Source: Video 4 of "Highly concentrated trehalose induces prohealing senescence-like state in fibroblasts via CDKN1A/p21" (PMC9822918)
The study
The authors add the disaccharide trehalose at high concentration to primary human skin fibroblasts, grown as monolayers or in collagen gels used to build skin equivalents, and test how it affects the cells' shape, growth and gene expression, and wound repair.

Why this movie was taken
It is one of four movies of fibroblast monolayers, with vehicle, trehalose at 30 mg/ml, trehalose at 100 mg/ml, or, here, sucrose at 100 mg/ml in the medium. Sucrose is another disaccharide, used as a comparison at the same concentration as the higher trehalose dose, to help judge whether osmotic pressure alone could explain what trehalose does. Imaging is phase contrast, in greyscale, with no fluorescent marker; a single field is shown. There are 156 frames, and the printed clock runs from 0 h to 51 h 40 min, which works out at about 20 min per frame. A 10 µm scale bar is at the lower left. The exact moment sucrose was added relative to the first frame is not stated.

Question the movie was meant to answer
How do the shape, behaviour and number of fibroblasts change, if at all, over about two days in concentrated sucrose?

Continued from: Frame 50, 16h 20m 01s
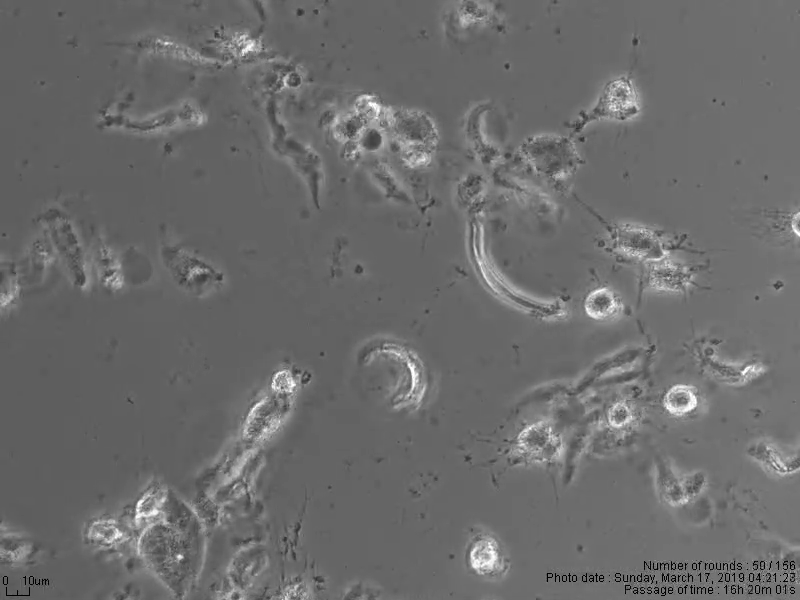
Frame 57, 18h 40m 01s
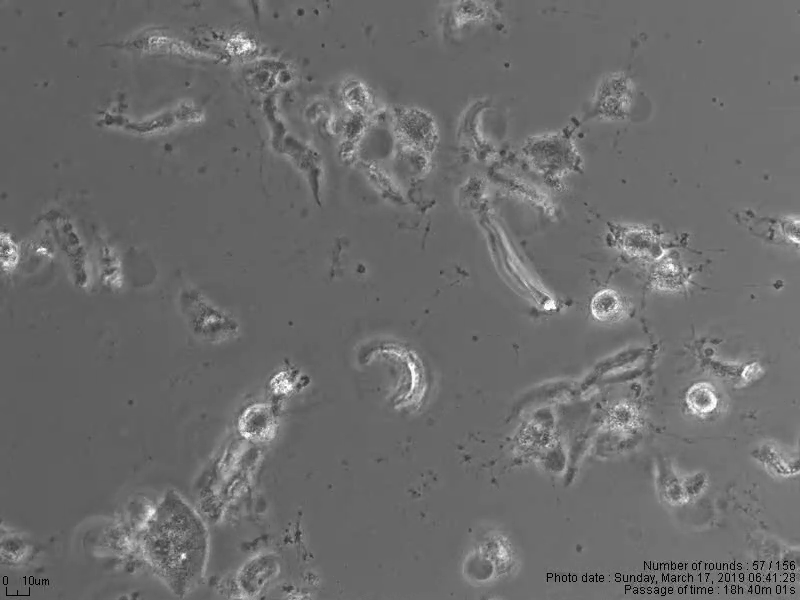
Membrane failure now overtakes cells that had still looked refractile, in a repeated sequence: the bright rim fades, a bleb emerges, and the bleb swells and pales. The radiating cell in the right-central tangle loses its rim by 17h 00 and then grows a dark globule, so its recent re-spreading did not predict survival. The two bodies beside the lower-left teardrop blur within a wide, pale halo by 17h 20. The bottom round cell follows by 18h 00, and the tailed upper-right cell blebs at 18h 20 and is a pale remnant by 18h 40. Swelling in such concentrated medium suggests that the membrane no longer excludes sucrose and ions, letting trapped macromolecules draw water in. The globule in the upper central mass likewise enlarges and pales.

A few cells still change shape. The sphere at the right edge re-extends along its strands by 17h 00, while the club-shaped cell's body rounds by 16h 40. The large crescent straightens and retracts its lower end, mainly after 18h 20; this could be active contraction or passive recoil. No division is visible.

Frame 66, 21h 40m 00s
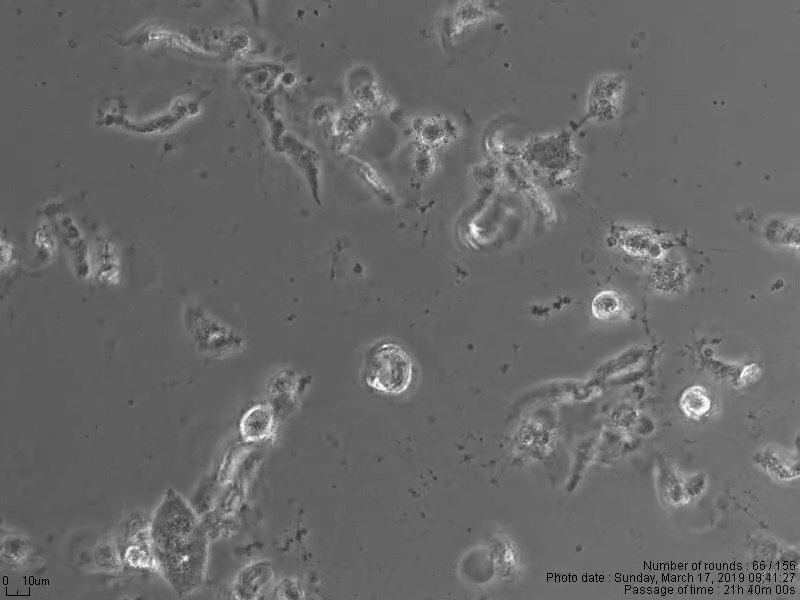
The fibroblasts now mostly lose anchorage or membrane integrity, with no clear re-spreading. The large crescent releases its lower end and folds by 19h 20 into a loop still tethered to the upper tangle, leaving dark fragments behind. Its blurred halo suggests it has lifted off the dish. It is the spindle beside it that had blebbed, and the crescent's own viability is unknown, so the recoil could be remaining contraction or the passive release of an old shape. The smaller, refractile crescent holds its shape until 19h 20, then curls progressively into a closed, round body by 21h 20. This probably reflects cortical tension in an almost unattached cell, not mitosis, and it does not divide.

The small ragged body above the club-shaped cell and the bright body at upper left lose their bright rims by 19h 20, and the lower of the two right-hand polygons turns dull by 20h 00. The round cell within the right-central tangle fades from about 20h 00 and bears a dark bleb by 21h 00. Membrane failure now probably includes a second cell that had re-spread. The polygon's spiky neighbour and several round cells stay refractile. In the upper central mass, one body draws in during the last 20 minutes, so release continues.

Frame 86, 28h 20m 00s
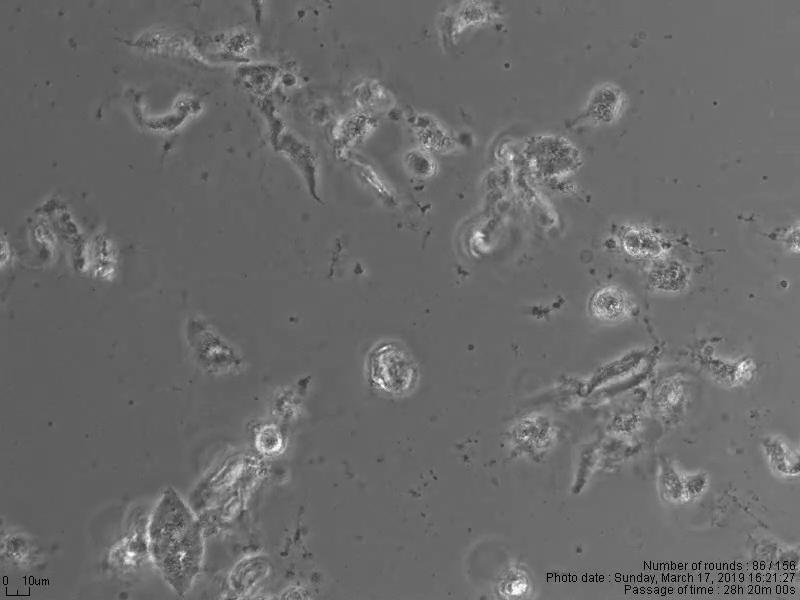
The surviving cells are still failing one at a time while the rest of the field becomes almost inert, so sucrose exposure is ending in loss of cells rather than adaptation. The round cell beside the right-central tangle stays refractile until 24h 00, but by 25h 00 only a pale, granular body lies nearby. The round cell above it keeps its bright rim until 27h 20, then dims by 28h 20. Both changes suggest membrane failure.

The club-shaped cell rounds by 24h 00 as a smaller, rough body appears below it. That body fades by 27h 20 and leaves granular remnants, so fragmentation or an overlapping dying cell is likelier than division. The curled mid-field cell stays round for the whole 6 h 40 min without dividing, further weakening mitosis as an explanation.

The dark, bent cell at upper left draws in its outer end only after 27h 20. With no re-spreading nearby, this could be passive recoil as old adhesions give way. Most pale cells hold their outlines, as expected of dead remnants still stuck to the dish.

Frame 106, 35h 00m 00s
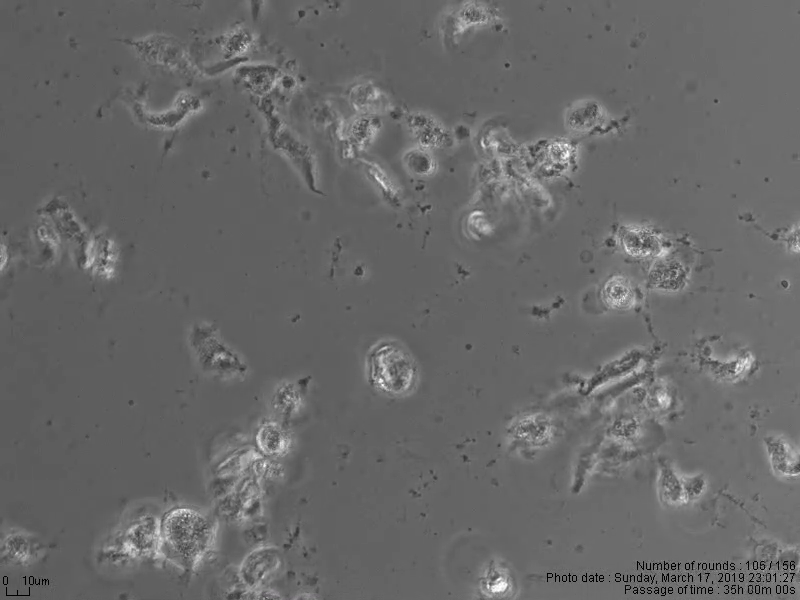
Fibroblasts that had kept their density for more than a day still let go, each within a single 20-minute step, and none spreads again. The large lens-shaped cell at lower left holds its two pointed ends until 33h 20; by 33h 40 it has rounded, and by 34h 00 it has a bright rim. Its end adhesions probably gave way under stored tension. It has not divided by 35h 00, and passive recoil of a dying cell remains possible.

At upper right, the pale, tailed cell, which lost its bright rim hours ago, is drawn along its tail onto the small granular cell by 31h 20. Between 32h 40 and 33h 00 that granular cell pulls in to a bright-rimmed round body, and coarse dark clumps remain around it. The pale body then shifts off, and by 34h 00 lies apart beside dark strands. The granular cell was therefore probably still intact and contractile, and moved its dead-looking neighbour passively, though overlap makes the parts hard to separate.

The dimmed round cell at right grows a dull bleb by 30h 20, supporting membrane failure. The round cell at the top of the lower-left chain loses brightness, and the mass beneath it crumples after 32h 40. The curled mid-field cell is unchanged.

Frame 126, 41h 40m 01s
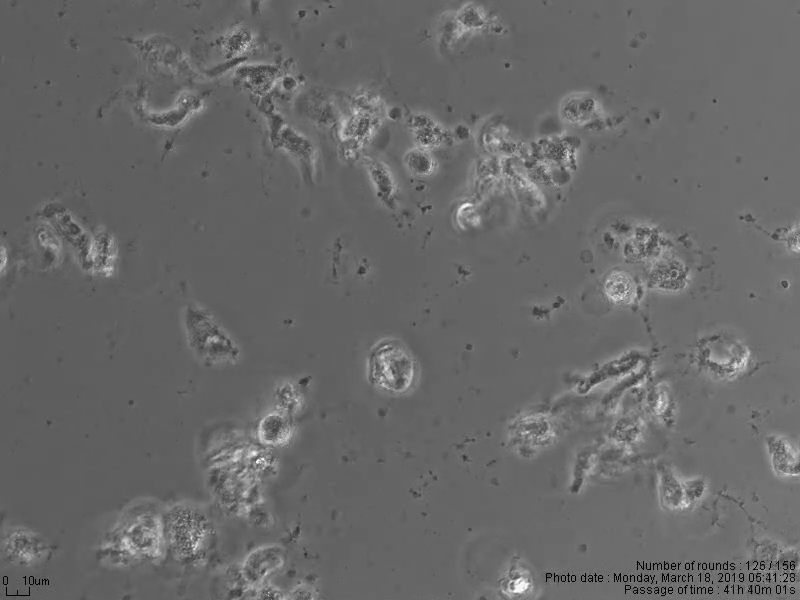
The last refractile fibroblasts are still failing, and the former lens-shaped cell at lower left now gives the clearest case. It stays a bright-rimmed sphere until 37h 20, then by 38h 20 is a dull, coarsely granular disc of similar width. Losing optical density without shrinking or dividing suggests membrane rupture, so its earlier rounding was more likely a prelude to death than mitosis.

The bright body among the upper-right granular remnants dims by 36h 00 into dark clumps. The spiky polygon above the right-hand round cell keeps its bright rim until 36h 00, then loses it by 36h 40 and becomes a pale, granular patch, probably by the same process.

Other changes look like slow decay: the elongated body at the lower end of the upper-left cluster loses the dark, pointed tip of its tail between 37h 20 and 38h 20, and the tail then fades to two pale strands. The crescent at right gradually widens into a ring, possibly by swelling. The triangular cell at left lengthens slightly, but passive loosening could explain that. The curled mid-field cell keeps its form, though shape alone cannot show it is alive. No division or lasting re-spreading is visible.

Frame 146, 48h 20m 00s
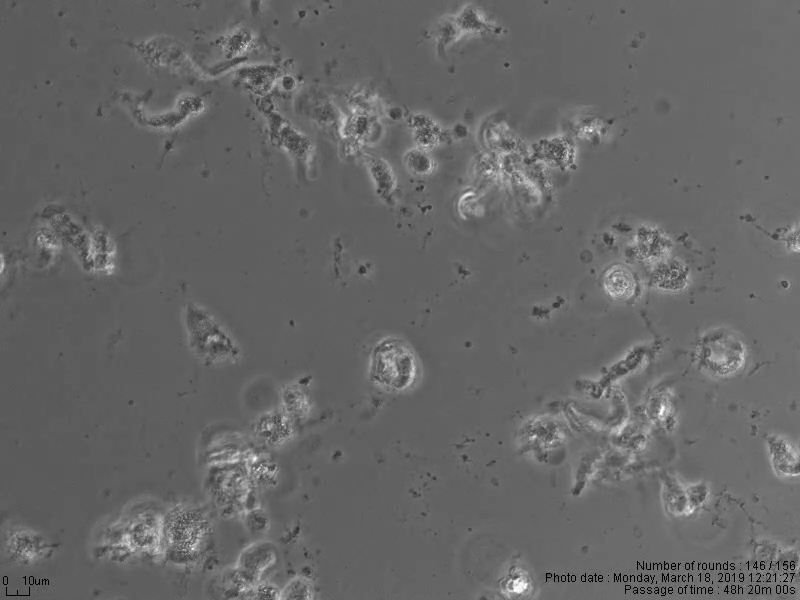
The remaining rounded fibroblasts are still losing membrane integrity, and no cell gains ground. The round cell in the lower-left chain keeps a bright rim until 45h 00, roughens by 46h 00, and by 48h 20 is a dark, granular remnant with a faint, swollen bleb beside it. Its rim lasted ten hours beyond the dimming I noted at 35 h, so that change was not its final rupture. The oval body at upper right holds its outline until 46h 00, then collapses to a small granular patch by 47h 20.

In the right-central tangle, one of two parallel rods gives way between 44h 00 and 45h 00 and bends into a hook. Decaying adhesions or a failing neighbour probably released it passively, since nothing re-extends. The crescent at right has filled out into a pale disc, which fits slow swelling of a leaky cell. The curled mid-field cell keeps its outline, but its interior looks coarser by 48h 20, perhaps early deterioration. No division is visible.

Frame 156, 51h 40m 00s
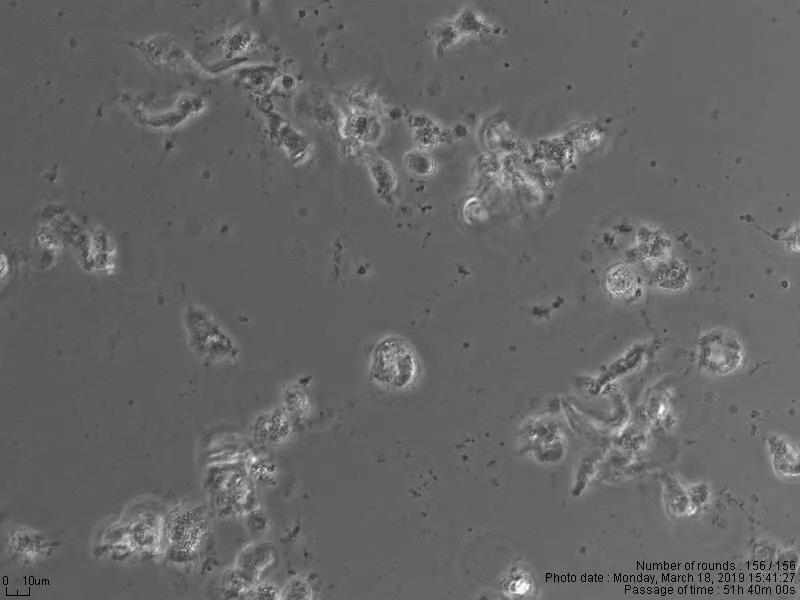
The field has now reached a near-static end state, with mostly dead fibroblasts decaying where they stuck to the dish. The elongated body at the lower end of the upper-left cluster keeps its pale tail remnants until about 50h 00, then by 51h 00 has shortened to a blunt, bright tip. This late release is probably passive, as nothing re-extends. The swollen bleb beside the lower-left chain fades almost completely, consistent with a failing membrane or lost contents. The right-hand round cell looks more coarsely granular, and the curled mid-field cell keeps its outline; neither is shown to be alive.

Over the movie, spread cells retract within about two hours, some re-spread temporarily, and nearly all then lose refractility, with no confirmed division. That order suggests early osmotic and adhesive stress, partial adaptation, then membrane failure. In the vehicle field, cells stay spread, divide and fill the dish as an aligned sheet. At the same concentration of trehalose, cells also draw together over the first 8 to 10 hours, but most remain attached and then re-spread. Early retraction is therefore plausibly a shared response to the sugar load, while the near-total loss seen here is not explained by disaccharide concentration alone.

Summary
Dermal fibroblasts stay spread by balancing actomyosin tension against adhesion to the dish and to neighbours. Sucrose barely crosses the membrane, so at this concentration it should also draw water from them. At 0 h they form a thin, overlapping, subconfluent network. By 2 h their margins have retracted, and by 5h 20 most are separate spindles or compact bodies, with strands left on the dish. In suspended leukaemia cells, 300 mM sucrose cuts volume to about 61% within 30 minutes, yet 95% are viable at 3 h (PMC6973338). The hours-long course here therefore suggests that failing adhesion adds to water loss.

Some cells spread again at 6h 40–7h 40, 10h 20 and 13h 20–16h 20, so cytoskeleton and adhesion still worked, probably with some osmotic adaptation. None of this lasted. From 6h 40, and widely by 18h 40, cells lost their bright rims and many blebbed, suggesting membrane failure. By 21h 40 only scattered dense or refractile cells remain; these fail one by one, two of them after rounding abruptly near 33 h. At 51h 40 the field holds mainly granular remnants and swollen bodies.

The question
In concentrated sucrose, the fibroblasts change from spread cells to narrow, then rounded or fragmented ones. They detach at their margins and tips, spread again only briefly, and show no confirmed division, although divisions can be recognised at the same frame interval in the vehicle field. Few, if any, apparently viable cells remain. The area occupied by cells and remnants falls to a little over half its starting value. The movie answers clearly for shape and behaviour: compare 0 h, 2 h and 5h 20 for retraction, 7h 40 and 10h 20 for temporary recovery, and 21h 40 and 51h 40 for failure. It answers number only partly, because remnants persist, cells overlap, one field is shown and no viability dye was used.

The matched movies narrow the cause. Vehicle cells keep dividing and align into a dense sheet, so the loss is not ordinary culture behaviour. In trehalose at 100 mg/ml, cells also pull together, more slowly, with occupied area at about 60% of its start by 7h 40. Some die, but most stay attached, re-spread into broad cells and bring the area back to about nine-tenths of its start. Osmotic load could explain the shared early retraction; osmotic pressure alone does not readily explain why sucrose cells die while trehalose cells recover. Single fields, the much denser vehicle start and any difference in exact molarity limit this.

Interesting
1. Re-spreading did not predict survival: one cell radiated new processes by 15h 40 but lost its rim by 17h 00. Restored adhesion may be separable from lasting osmotic tolerance. The sequence is clear, the mechanism a guess. Track volume, paxillin and traction force in the same cells, with and without myosin inhibition.

2. Dying cells formed swelling blebs despite concentrated medium. Leaky membranes may admit sucrose and ions while trapped macromolecules draw in water, the colloid-osmotic lysis known after membrane permeabilisation (PMC6024578). I am moderately confident of membrane failure, less of this route. Image propidium iodide and fluorescent dextrans of several sizes, with caspase and necroptosis inhibitors.

3. Two disaccharides of equal mass concentration gave similar early retraction but opposite outcomes. Trehalose may protect the cells, or sucrose may harm them beyond its osmotic effect; these movies cannot tell which. The contrast is clear in one field each, the cause a guess. Match measured osmolality, add mannitol and sorbitol arms, mix the two sugars, and follow volume, NFAT5 activity and viability dye in the same cells.

